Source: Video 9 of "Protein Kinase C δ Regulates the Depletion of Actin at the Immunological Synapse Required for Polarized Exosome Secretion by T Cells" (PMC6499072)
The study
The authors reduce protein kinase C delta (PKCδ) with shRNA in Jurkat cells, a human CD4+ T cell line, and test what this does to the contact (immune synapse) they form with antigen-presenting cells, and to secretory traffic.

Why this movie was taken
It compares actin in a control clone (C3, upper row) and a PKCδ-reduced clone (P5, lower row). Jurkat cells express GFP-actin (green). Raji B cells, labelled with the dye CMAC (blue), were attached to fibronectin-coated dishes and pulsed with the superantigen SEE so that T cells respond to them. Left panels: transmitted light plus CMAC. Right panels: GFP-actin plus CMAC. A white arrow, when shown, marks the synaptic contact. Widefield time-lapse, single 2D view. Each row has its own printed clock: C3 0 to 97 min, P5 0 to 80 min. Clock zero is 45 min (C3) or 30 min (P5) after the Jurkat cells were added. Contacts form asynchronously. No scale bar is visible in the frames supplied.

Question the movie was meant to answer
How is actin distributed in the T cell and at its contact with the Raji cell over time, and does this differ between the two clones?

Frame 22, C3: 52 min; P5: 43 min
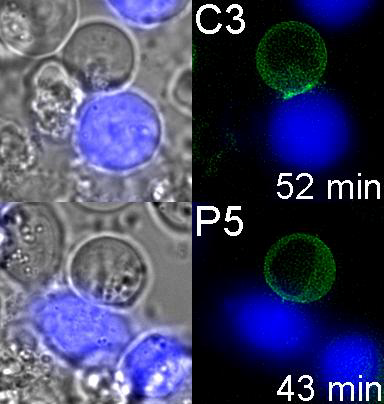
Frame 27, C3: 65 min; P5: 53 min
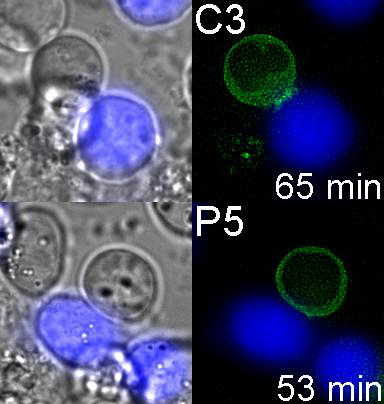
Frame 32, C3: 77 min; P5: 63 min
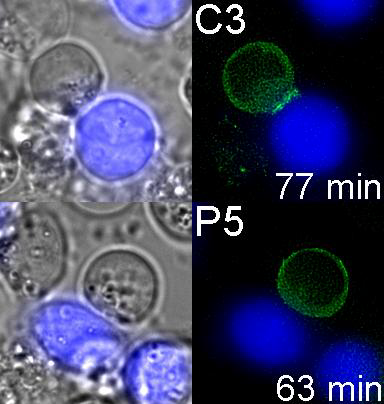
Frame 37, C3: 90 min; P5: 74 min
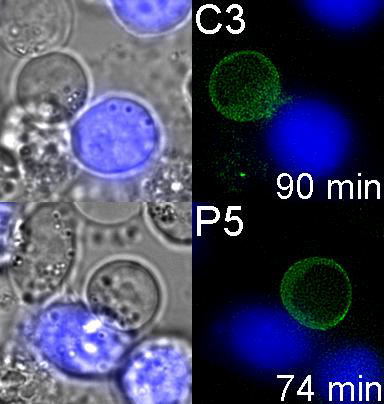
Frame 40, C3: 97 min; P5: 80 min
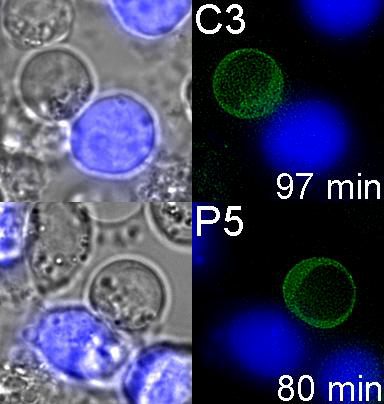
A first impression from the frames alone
Synaptic actin in the control cell falls and is rebuilt in small rounds, from different parts of the contact. Seen: after the large first spread, bright GFP-actin dips at 45, 55 and 67-70 min and returns at 52, 60 and 77 min. The 77 min return begins as a projection at one margin, and the signal then moves to the opposite margin by 82 min. The cell keeps its GFP-actin, so bleaching does not explain the dips. The separate GFP-positive object beside the Raji cell gives a rough focus check: it is dim through 50-60 min, across both peaks and a dip, but clear at 67-70 min when synaptic actin is low, so focus does not track the cycle simply. It also fades at 92-97 min, so the final loss is less secure. Inference: repeated local polymerisation, possibly from pulsed receptor signalling or from new patches of Raji membrane engaged as the T cell moves around it.

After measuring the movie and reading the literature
Fading T-cell contact actin flickers, not clear cycles
In the one control T cell shown, a small actin patch at the B-cell contact flickers above image noise after the first large burst, but the flicker has no measurable rhythm and partly follows focus changes, so it does not show repeated rebuilding of the synapse.

The claim of repeated rebuilding needs three things this material cannot give: a whole-volume measurement, a signalling reporter and a second cell. The test that could be run, for order in time, came out against it. What remains is one cell with a flickering, small contact signal.

That cell first makes a large actin burst against the Raji cell. From 45 min it carries little: excess contact actin is at most 159 units, against 237-969 at 22-42 min. Contact actin divided by distal cortex in the same frame has maxima at 52 (3.44), 57 (3.23), 72 (2.71), 77 (2.47) and 82 min (2.41), with lows at 55 (1.99), 67 (1.39), 75 (1.93) and 80 (1.83), and then 1.22-1.51 from 85 min. All five maxima exceed every null arc (max 1.46) and the late contact of the one P5 cell (max 1.85). Pixel noise, bleaching and uniform gain do not explain them. The reader missed 57 min, called the decline at 60 min a return, and dated the third return to 77 rather than 72 min.

The series turns as often as an unordered one (10 turning points, 11.3 expected) and has no lag-1 memory (0.05). At 2.5 min sampling there is no resolvable cycle.

Focus matters more than the reader thought. Video 8 is the same recording with CFP-CD63: no repeat, but a focus check inside the T cell. From 42 to 45 min the outline grows from 29 to 34 px and the CD63 cluster blurs, while the debris stays sharp. The first dip is therefore confounded, and debris is the wrong reference. Across frames 19-34, actin changes follow CD63 sharpness (rho 0.66) and run against nucleus/cortex ratio (rho -0.53). With the contact rim excluded the CD63 link is weaker (p = 0.11), and cleaned transmitted-light indices show none in that interval. At 67 min CD63 is well resolved while actin is low, so focus is unlikely to be the whole story.

At 67-82 min a projection sits at one margin, then a band at 77 min, then a spot at the opposite margin at 82, with a return towards the first margin at 80. That positions differ is seen; turnover rather than passage through the plane is inferred; receptor pulses or fresh Raji membrane are untested.

Fig. 8A plots this recording with an earlier dip and rebound, but flat at about 1 from movie minute 47. My ratio is 1.6-2.2 at 50-65 min. The nearest opened paper, PMC3890291, shows Jurkat-Raji protrusions retracting to a band; PMC7049817 calls the synaptic actin ring continuously fluctuating. What is left is one late, single-plane example of a known kind.

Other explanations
1. Mostly focal-plane sampling of smoothly declining actin (about 35%). For: the plane change at the deepest drop, and the CD63, nucleus/cortex and debris correlations in a check. Against: 67 min; cleaned transmitted-light indices do not follow actin over frames 19-34 (permutation p 0.2-0.9), although one (Raji rim, frames 10-40) reached p = 0.04; the CD63 link weakens to p = 0.26 without frames 19-20 and the rim.

2. Separate rounds of rebuilding from receptor pulses or fresh Raji membrane (about 10%). For: change of margin; the Raji bearing from the T cell drifts from about 70 to 45 degrees during 45-82 min. Against: no order in time, one cell, no signalling reporter, no volume.

3. Bleaching or uniform gain: rejected as sole cause, since the ratio is normalised within frames and dips reverse inside five-frame blocks.

4. Pixel noise: rejected by null arcs.

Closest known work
Nearest, PMC3890291 (COTL1; opened in passages): same system, GFP-actin Jurkat on SEE-pulsed CMAC Raji, live. A lamellipodial protrusion lasts up to 10 min, then retracts to an F-actin band. Differs: imaging lasts 33 min and no late returns are described in the passages read. Left as new: only that one contact still shows small actin maxima 35-65 min after its first burst, with unresolved origin.

PMC7049817 (opened in passages): the synaptic F-actin/integrin ring 'undergoes continuous fluctuations'; actin foci continuously form and dissipate. Differs: T cells on activating surfaces or other APCs, high-resolution imaging.

PMC4448150 (opened in passages): CTL-target contacts keep peripheral projections; actin clears, then recovers after secretion. Differs: CTLs, 4D.

PMC12936205 (opened in passages): outward actin waves in primary T cells, said to be missing in Jurkat, so not a ready explanation.

PMC7890359 (opened in passages): review of reversible synaptic actin, citing Ritter 2017. Ritter 2017 (PMC5559056) could not be opened. Sims 2007 is known only as cited in PMC7049817.

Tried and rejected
A first transmitted-light index (whole T-cell interior mean) followed changes in actin (rho 0.64, p = 0.01, frames 19-34). A cleaner version (distal half, background-subtracted, no blue overlay) did not (rho 0.39, permutation p = 0.23), so it is not relied on; the dead cell overlapping the T cell probably contaminated it. The cleaned level correlation, not tested by permutation, stayed positive (rho 0.56).

An early null-arc estimate was inflated by the printed 'C3' label and was redone with text masked. The first segmentation had errors at frames 9 and 26 and was replaced. The frame 9 fit in a check remains poor, as the cell body is out of focus; it is not used.

Debris as focus reference was rejected: it stayed sharp through the 42-45 min plane change.

